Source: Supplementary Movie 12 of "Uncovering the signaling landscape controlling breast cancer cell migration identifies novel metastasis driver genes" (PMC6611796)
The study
The authors use siRNA to knock down several thousand signalling-related genes one by one in two highly motile human triple-negative breast cancer cell lines, Hs578T and MDA-MB-231, and use imaging to test what each knockdown does to cell migration.

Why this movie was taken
It belongs to a set of live recordings of selected knockdowns and mock-transfected controls in both lines. Here MDA-MB-231 cells were transfected with a pool of four siRNAs against BUD31, a core splicing factor. About 65 h after transfection they were seeded on fibronectin-coated glass in 96-well plates. The cells stably express GFP, shown in grey, which marks the cells themselves and does not report any signal. Single panel, 20x objective, 2x2 stitched field, one frame every 12 min for about 12 h (59 frames), played at 10 frames/s. No clock or scale bar is printed. No control is shown in this file.

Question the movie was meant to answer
How do individual cells behave and move over about 12 h after BUD31 siRNA treatment?

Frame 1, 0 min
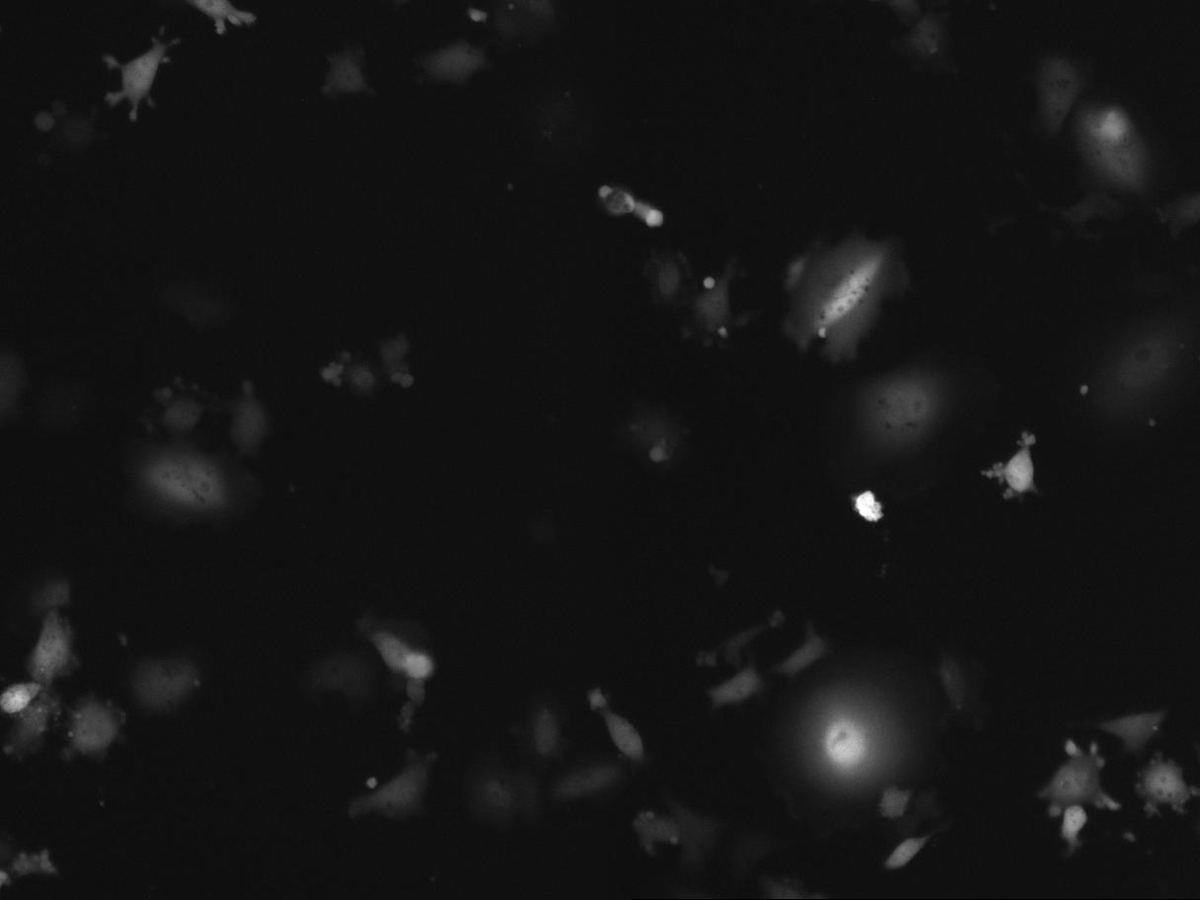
MDA-MB-231 cells are mesenchymal-like and usually migrate singly: integrins grip the fibronectin, Rac- and Arp2/3-driven actin pushes a lamellipodium forward, and Rho-driven myosin contraction retracts the rear. Speed and direction depend on how these activities are balanced across the cell. BUD31 acts far upstream as a spliceosome component; in ovarian cancer cells its loss causes widespread exon skipping (PMC9587234), so many transcripts should be affected. By now, at least 65 h after transfection, short-lived proteins made from those transcripts may have run down, and the movie asks what movement remains.

The cells have attached sparsely, so most have free substrate around them, but their shapes differ widely. A few are spindle-shaped or triangular, close to the usual form of this line, while others are very large and flat, some with dark vacuole-like spots. Several have a compact body bearing short, branched, knob-tipped projections instead of one broad leading edge, which suggests that protrusion is poorly polarised or that arms have failed to retract. Others carry round blebs, and one very bright, shrunken cell with a lumpy outline is probably dying or dead. GFP brightness mainly reflects expression level and cell thickness. One frame cannot show movement, and without a control these shapes cannot yet be attributed to BUD31 loss.

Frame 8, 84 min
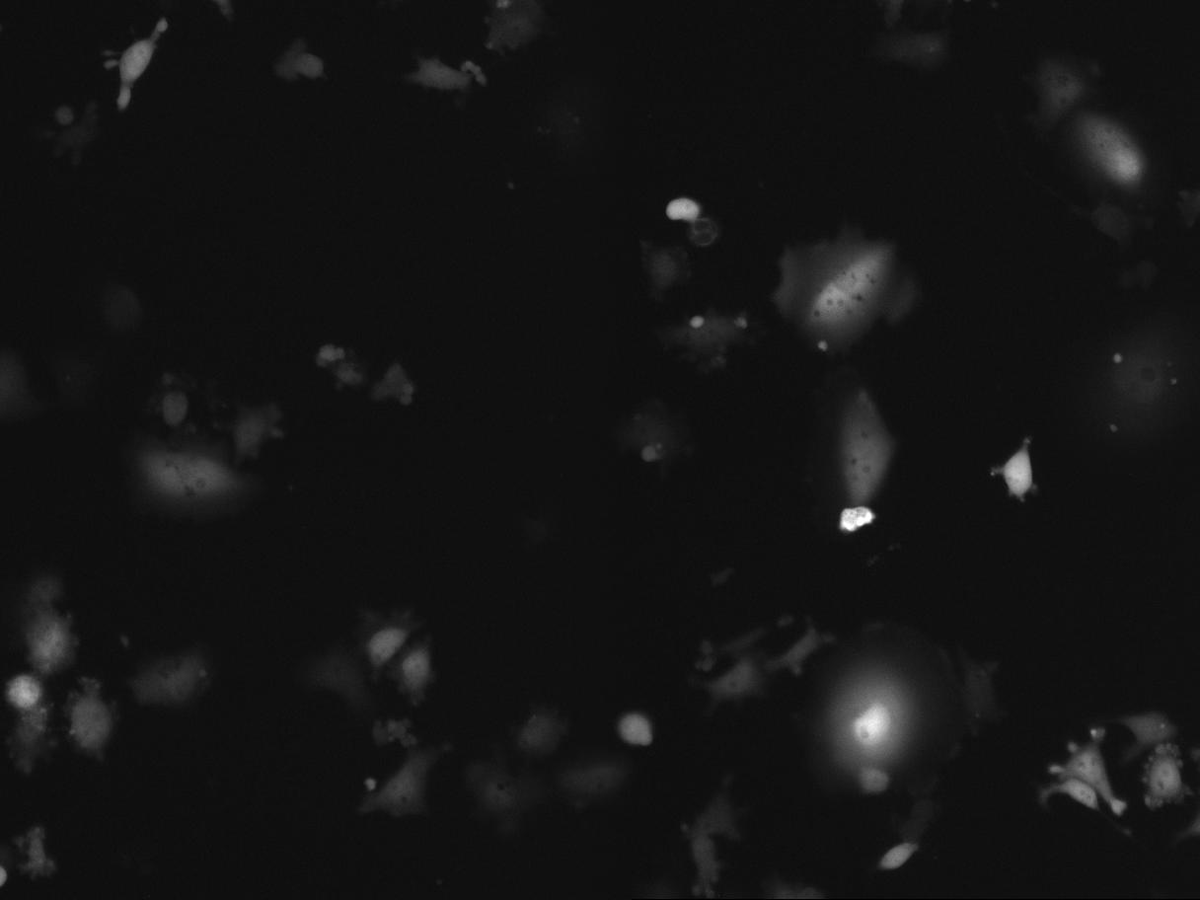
The cells are still making and withdrawing protrusions, but for most of them this produces little travel. The compact, knob-armed cell on the right reshapes its arms while its body stays in place, and the branched cell at upper left draws in several side arms to become nearly bipolar, again with little displacement. Arms can therefore retract, which weakens my earlier idea of retraction failure. Actin turnover and contractility evidently persist, and what is lacking is probably one dominant front. The vacuolated flat cell likewise reshapes its lamella around a stationary centre.

Movement is not abolished. The largest cell advances as a unit, its thick centre moving by about two-thirds of its own width and its lamella following, while a small knobbed cell at its margin rounds up. A large flat cell, whose faint lamella already reaches the bright, shrunken cell at the start, narrows its thick body into a spindle pointing at that cell. The small bright cell near the vacuolated one shifts by little more than its own width as an attached hollow body swings around it. One spindle cell rounds up by 24 min and stays round, which fits mitotic entry or loss of adhesion before death; no division is visible yet.

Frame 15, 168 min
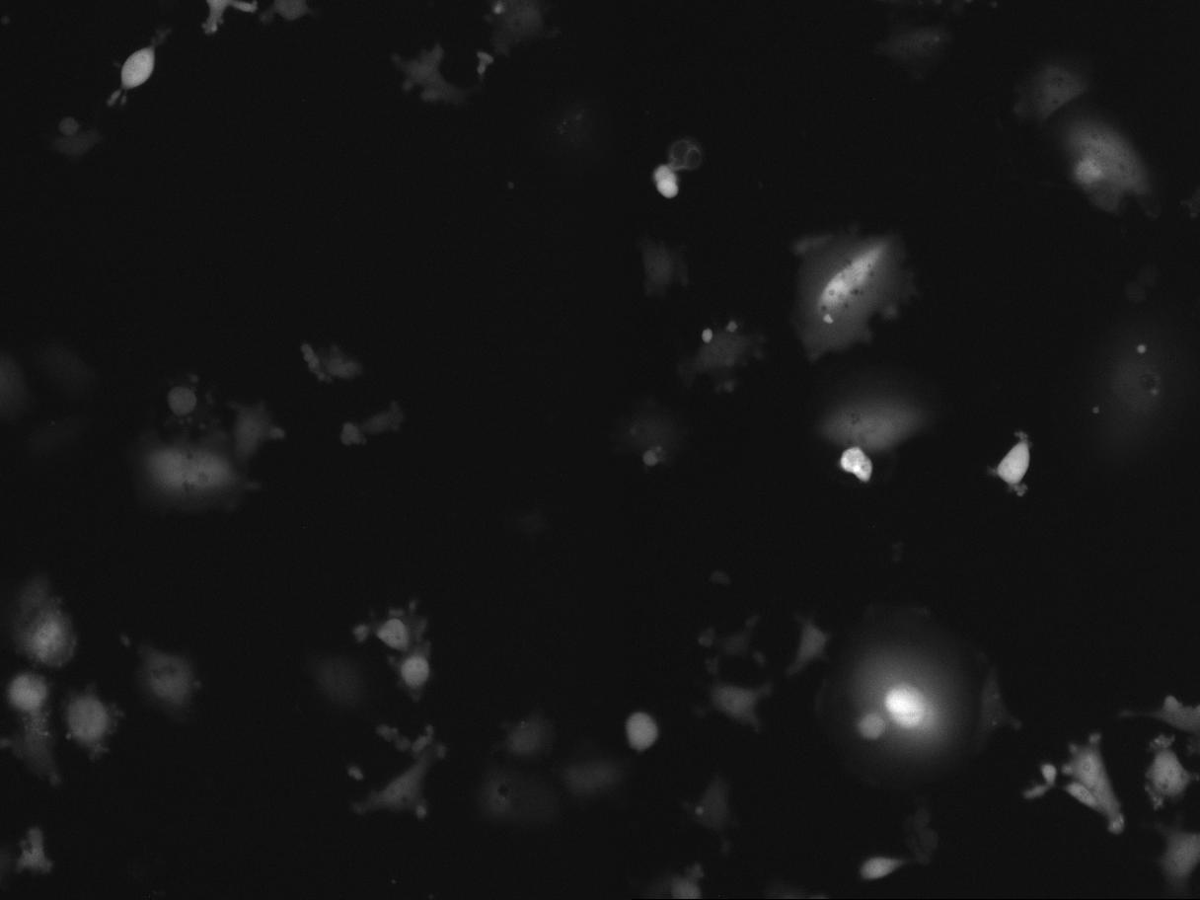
The cells keep remodelling, but newly made protrusions rarely become a lasting front. The compact cell on the right almost loses its arms by 144 min, then grows a knobbed cluster at the opposite end within 12 min, yet its body barely moves. Actin assembly and contraction are therefore working quickly; probably adhesions or polarity signals fail to stabilise one end.

The flat cell joined to the shrunken cell shows that traction persists. It spreads from a spindle, extends a thin lamella on the far side, and turns its long axis by about a right angle. Its lower end shortens, drawing the shrunken cell along, which suggests attached, passive cargo.

The largest cell is a real exception: its thick centre, probably including the nucleus, and its broad lamella move together in the same direction as before, so this is sustained migration and not a shift of contents inside a fixed outline. The small cell that rounded at its margin is carried inward until it lies beside the centre, perhaps by rearward cortical flow; whether it sits on top or inside cannot be told. A round cell in the lower middle, the one that rounded up by 24 min, has not divided, making a normal-length mitosis less likely; mitotic arrest or failing adhesion remain possible.

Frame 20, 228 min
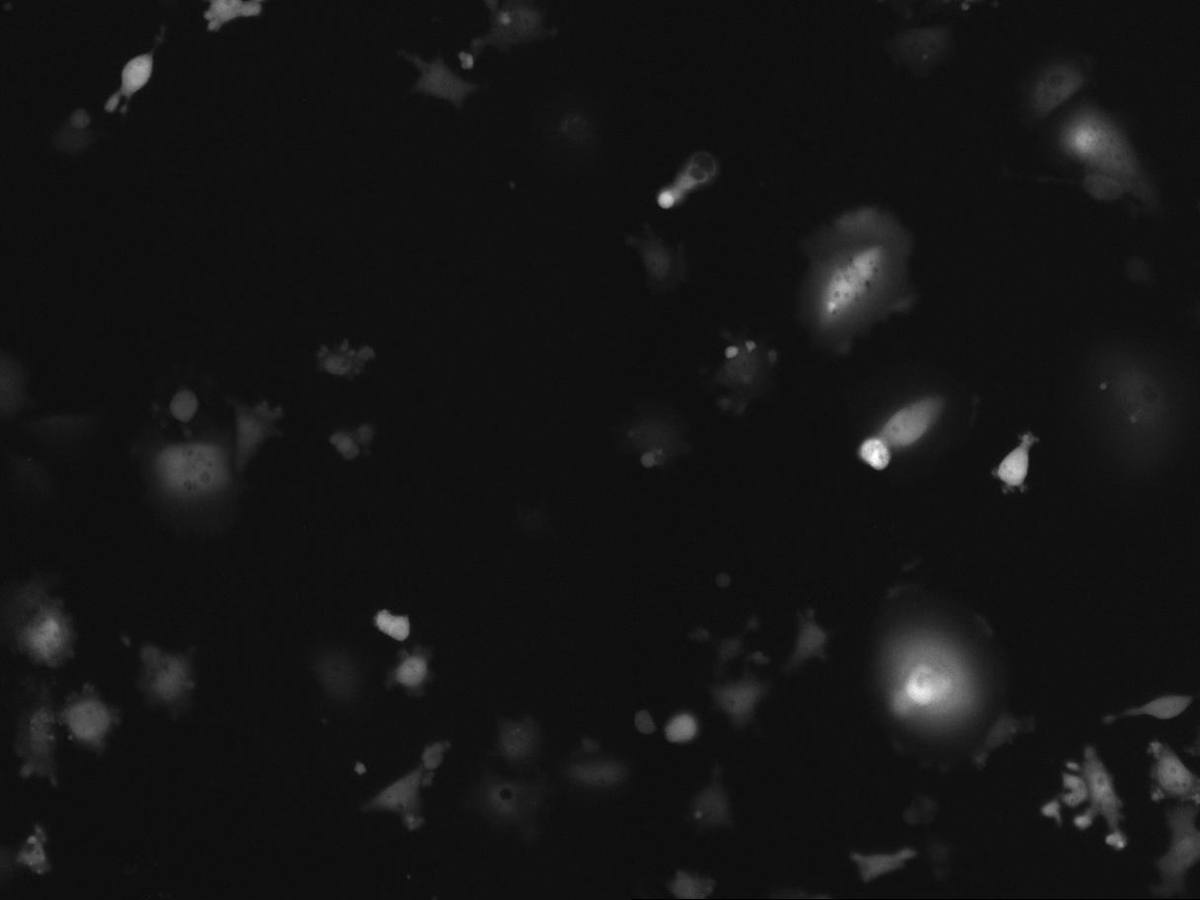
The cells keep spending actin activity on shape rather than travel. The compact cell on the right pushes out knobbed side arms around 192 min and withdraws them within about 24 min, its body still in place, which strengthens the idea that protrusions fail to stabilise. The cell coupled to the shrunken one contracts from a broad sheet into a tight spindle and tows its cargo a short way, so myosin-driven traction still works.

The long-rounded lower-middle cell elongates at 204 min, then separates into a brighter sphere and a smaller, dimmer body. That could be a late, unequal division, but a large bleb or fragment is equally possible. Another cell has lost its arms and rounded by 180 min, and is two-lobed at 228 min; its fate is open. Near the vacuolated cell, the bright cell and its hollow body still swing around each other on their shared stalk, probably one poorly anchored cell with a giant vacuole or bleb.

The largest cell keeps advancing at its earlier pace. The small round body carried in from its margin now overlaps the thick centre, which suggests a neighbour lying on top or being engulfed.

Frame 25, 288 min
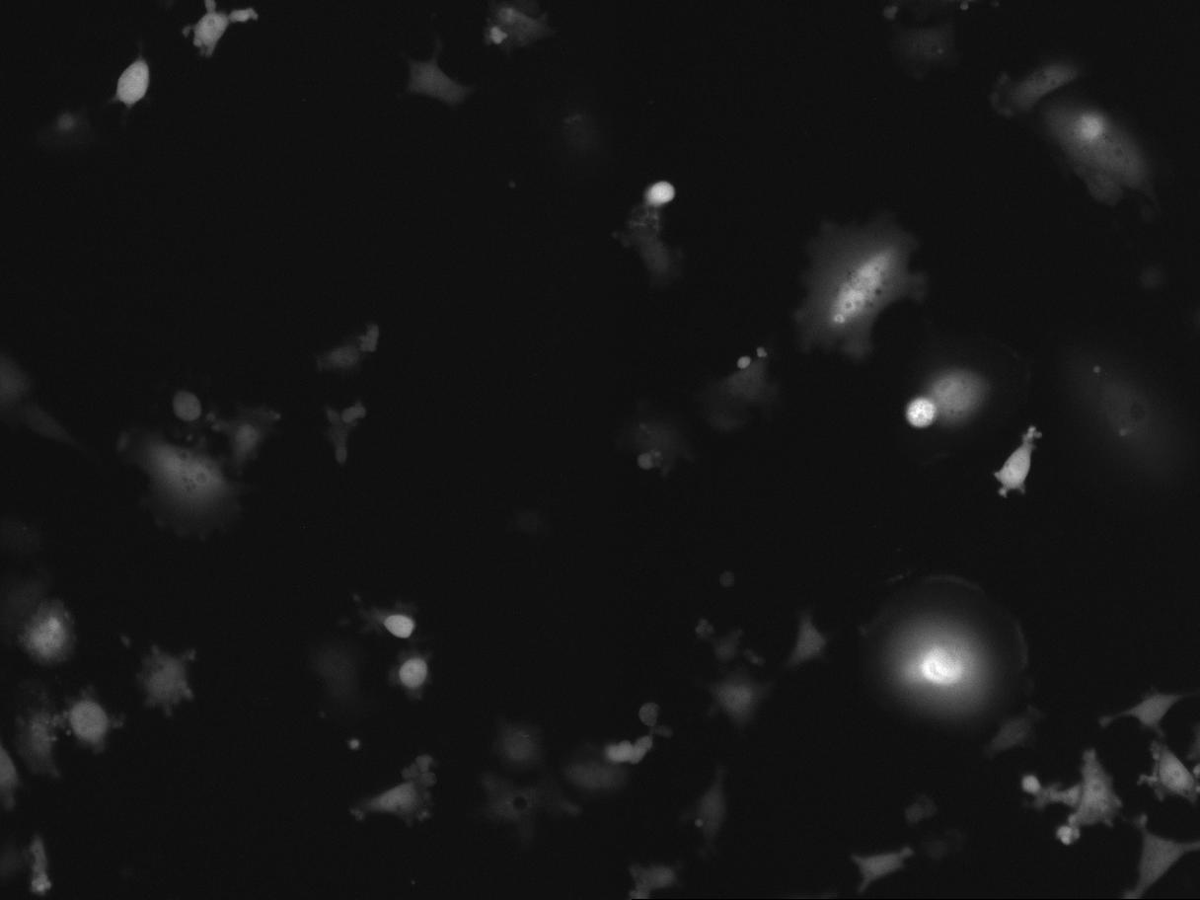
Rounding proves reversible in these cells, so they can still rebuild protrusions. The two-lobed cell sprouts branched arms by 240 min, leaves a few small pieces beside it, and by 288 min is one bright, compact body with faint branched processes; it re-forms as a single cell, so its two lobes were probably not daughters. The bright lower-middle sphere also loses its roundness from 252 min and stretches past its smaller companion, which stays round. Recovery from poor adhesion fits both better than division. Either way, it argues against these cells having simply been dying.

Travel is still selective. The cell with cargo re-forms a broad, thin lamella on the side away from the shrunken cell and advances, towing it mainly before 264 min, so polarity and traction can line up. The largest cell keeps moving too, by almost half its thick centre's width, even though its lamella looks nearly circular; its ruffles lie mostly on the leading side, so the outline hides a working front. The vacuolated cell's edge becomes scalloped around a fixed body, probably because adhesion and protrusion are shared among many sites. The compact cell on the right still stays in place. The bright cell's hollow body swings around it again, supporting weak anchorage.

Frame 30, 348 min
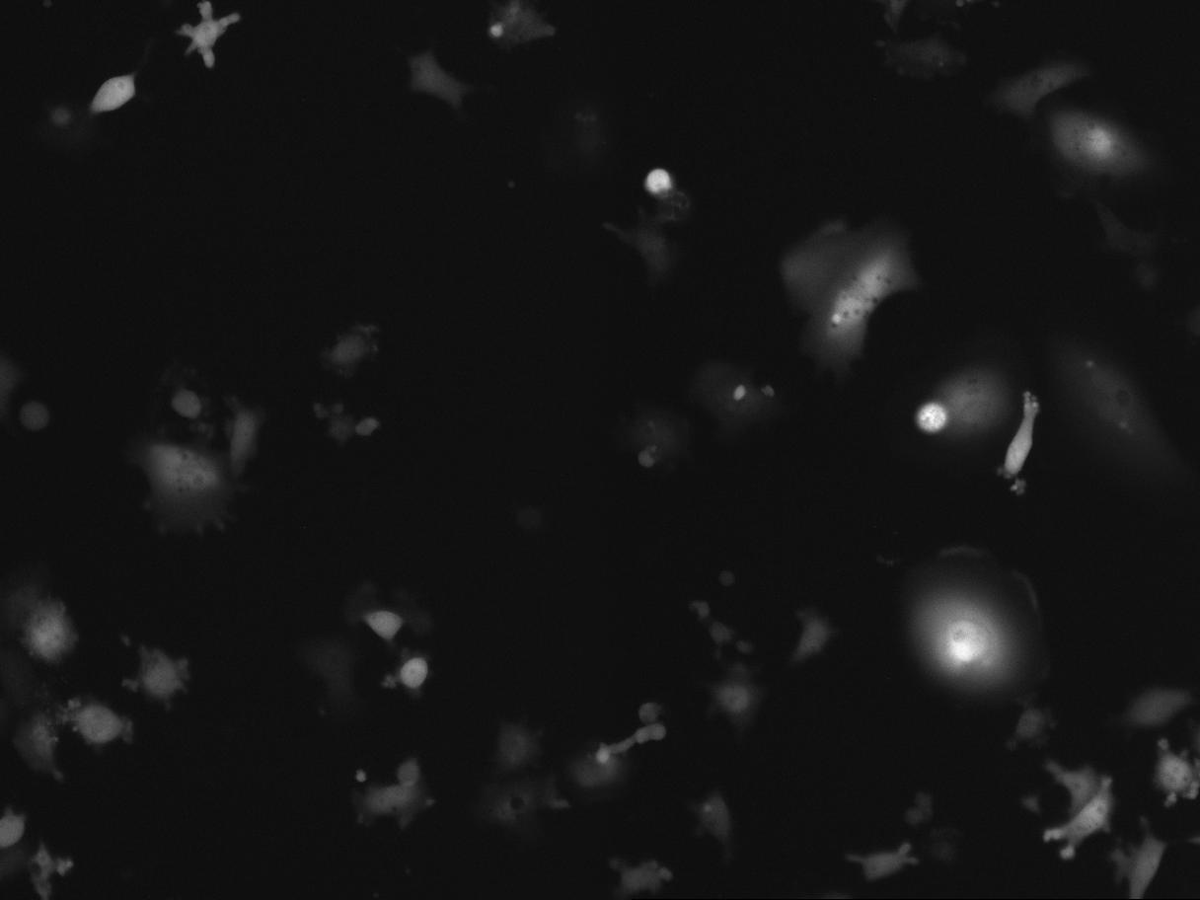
Polarity can arise in these cells, but it yields travel only when front extension is matched by rear withdrawal. The largest cell does this best: its thick centre shifts by about two-thirds of its width, its fastest hour so far, while the lamella recedes behind and keeps a ruffled edge ahead.

The vacuolated cell draws in its scalloped margin by 324 min, then sends out a broad, smooth lamella on one side by 348 min, evidently strong actin assembly, yet its body has not followed. The compact cell on the right elongates from 324 min, keeping one long axis but with knobbed processes at both ends. This refines my idea that protrusions fail to stabilise: an axis can persist, but two competing ends probably cancel. The upper-left branched cell, now a spindle, creeps away from its starting site trailing a thin process. Beside it a different cell, which has come in from the top edge, spreads as a multi-armed star and stays put, so neighbours on the same substrate differ in whether one end wins.

The elongating lower-middle cell flattens by 324 min, then thins into a beaded strand still reaching its round companion; this resembles stretching or incomplete retraction and does not establish division.

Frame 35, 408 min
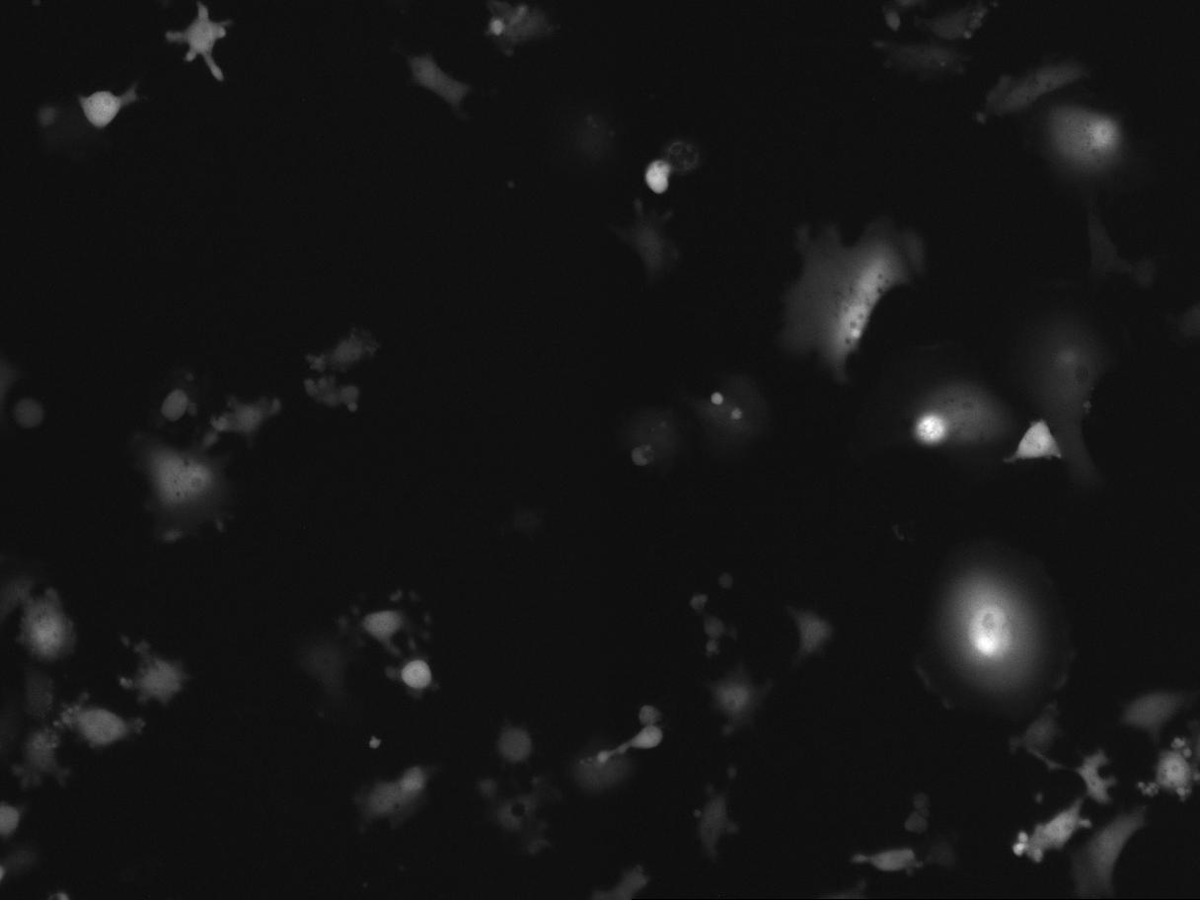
One end can win in the compact cell on the right, but polarising still buys it little travel. It withdraws its lower knobs by 372 min and becomes a teardrop trailing a thin upper process. At 396 min it sprouts small feet at the lower end, then loses the trailing process and spreads a broad base by 408 min. This supports the idea that two competing ends had cancelled; probably one end now holds adhesions while myosin clears the other.

The largest cell keeps travelling at about its average pace, nearly half its thick centre's width in the hour, while ruffles fade from the upper right margin and appear along the lower edges. Its front is therefore being relocated while the body still moves. The vacuolated cell's smooth lamella breaks into lobes without pulling the body along, probably because protrusion outpaces traction.

At lower right, two overlapping armed cells separate by 396 min; nothing indicates a division. The lower-middle strand gathers most of its mass beside its round companion, favouring incomplete retraction.

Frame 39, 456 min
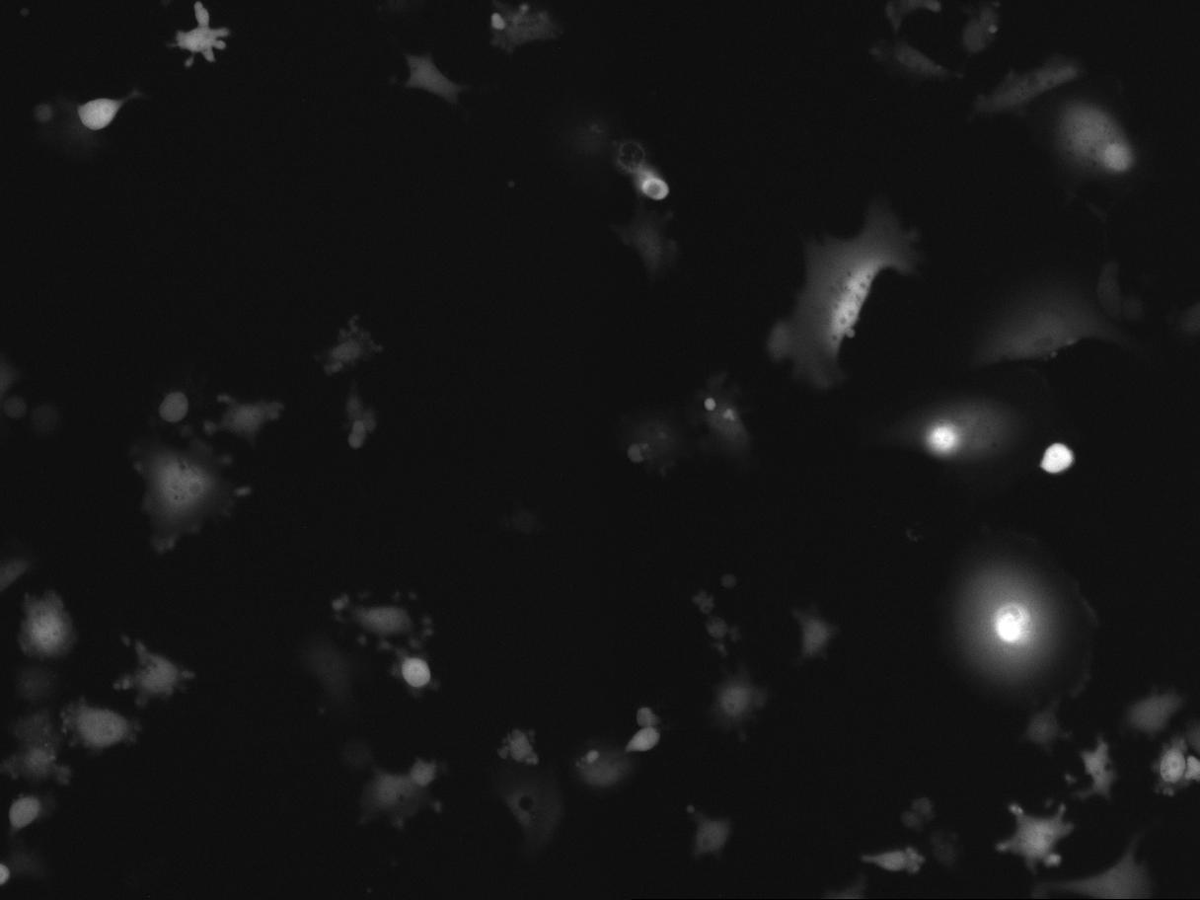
The compact cell on the right loses its newly won polarity and then its spread shape. By 420 min its broad base has given way to a triangle with a thin upper process and side knobs. These withdraw by 444 min, and by 456 min it is a smooth, bright sphere a little more than its own width from its starting site, so the dominant end I described was short-lived. Rounding this abrupt fits mitotic entry or general adhesion loss; no division is visible.

The dim, flat cell beside it polarises better. It pulls in its long lower tail by 420 min, then spreads sideways into a crescent with a concave, smooth rear, its body shifting away from that edge, probably as myosin tension clears rear adhesions.

The largest cell's centre moves sideways toward a newly ruffled margin, so its path has turned. The vacuolated cell extends both ends around a concave side, its body nearly fixed. The lower-middle strand finally retracts into a teardrop but leaves a bright fragment on the flat neighbour it had stretched over, so retraction was slow and tore the strand. Nearby, a knobbed cell flattens into a smooth lamella around a dark hole, while the dim cell beside it rounds by 420 min and is covered in blebs by 456 min, perhaps the start of death.

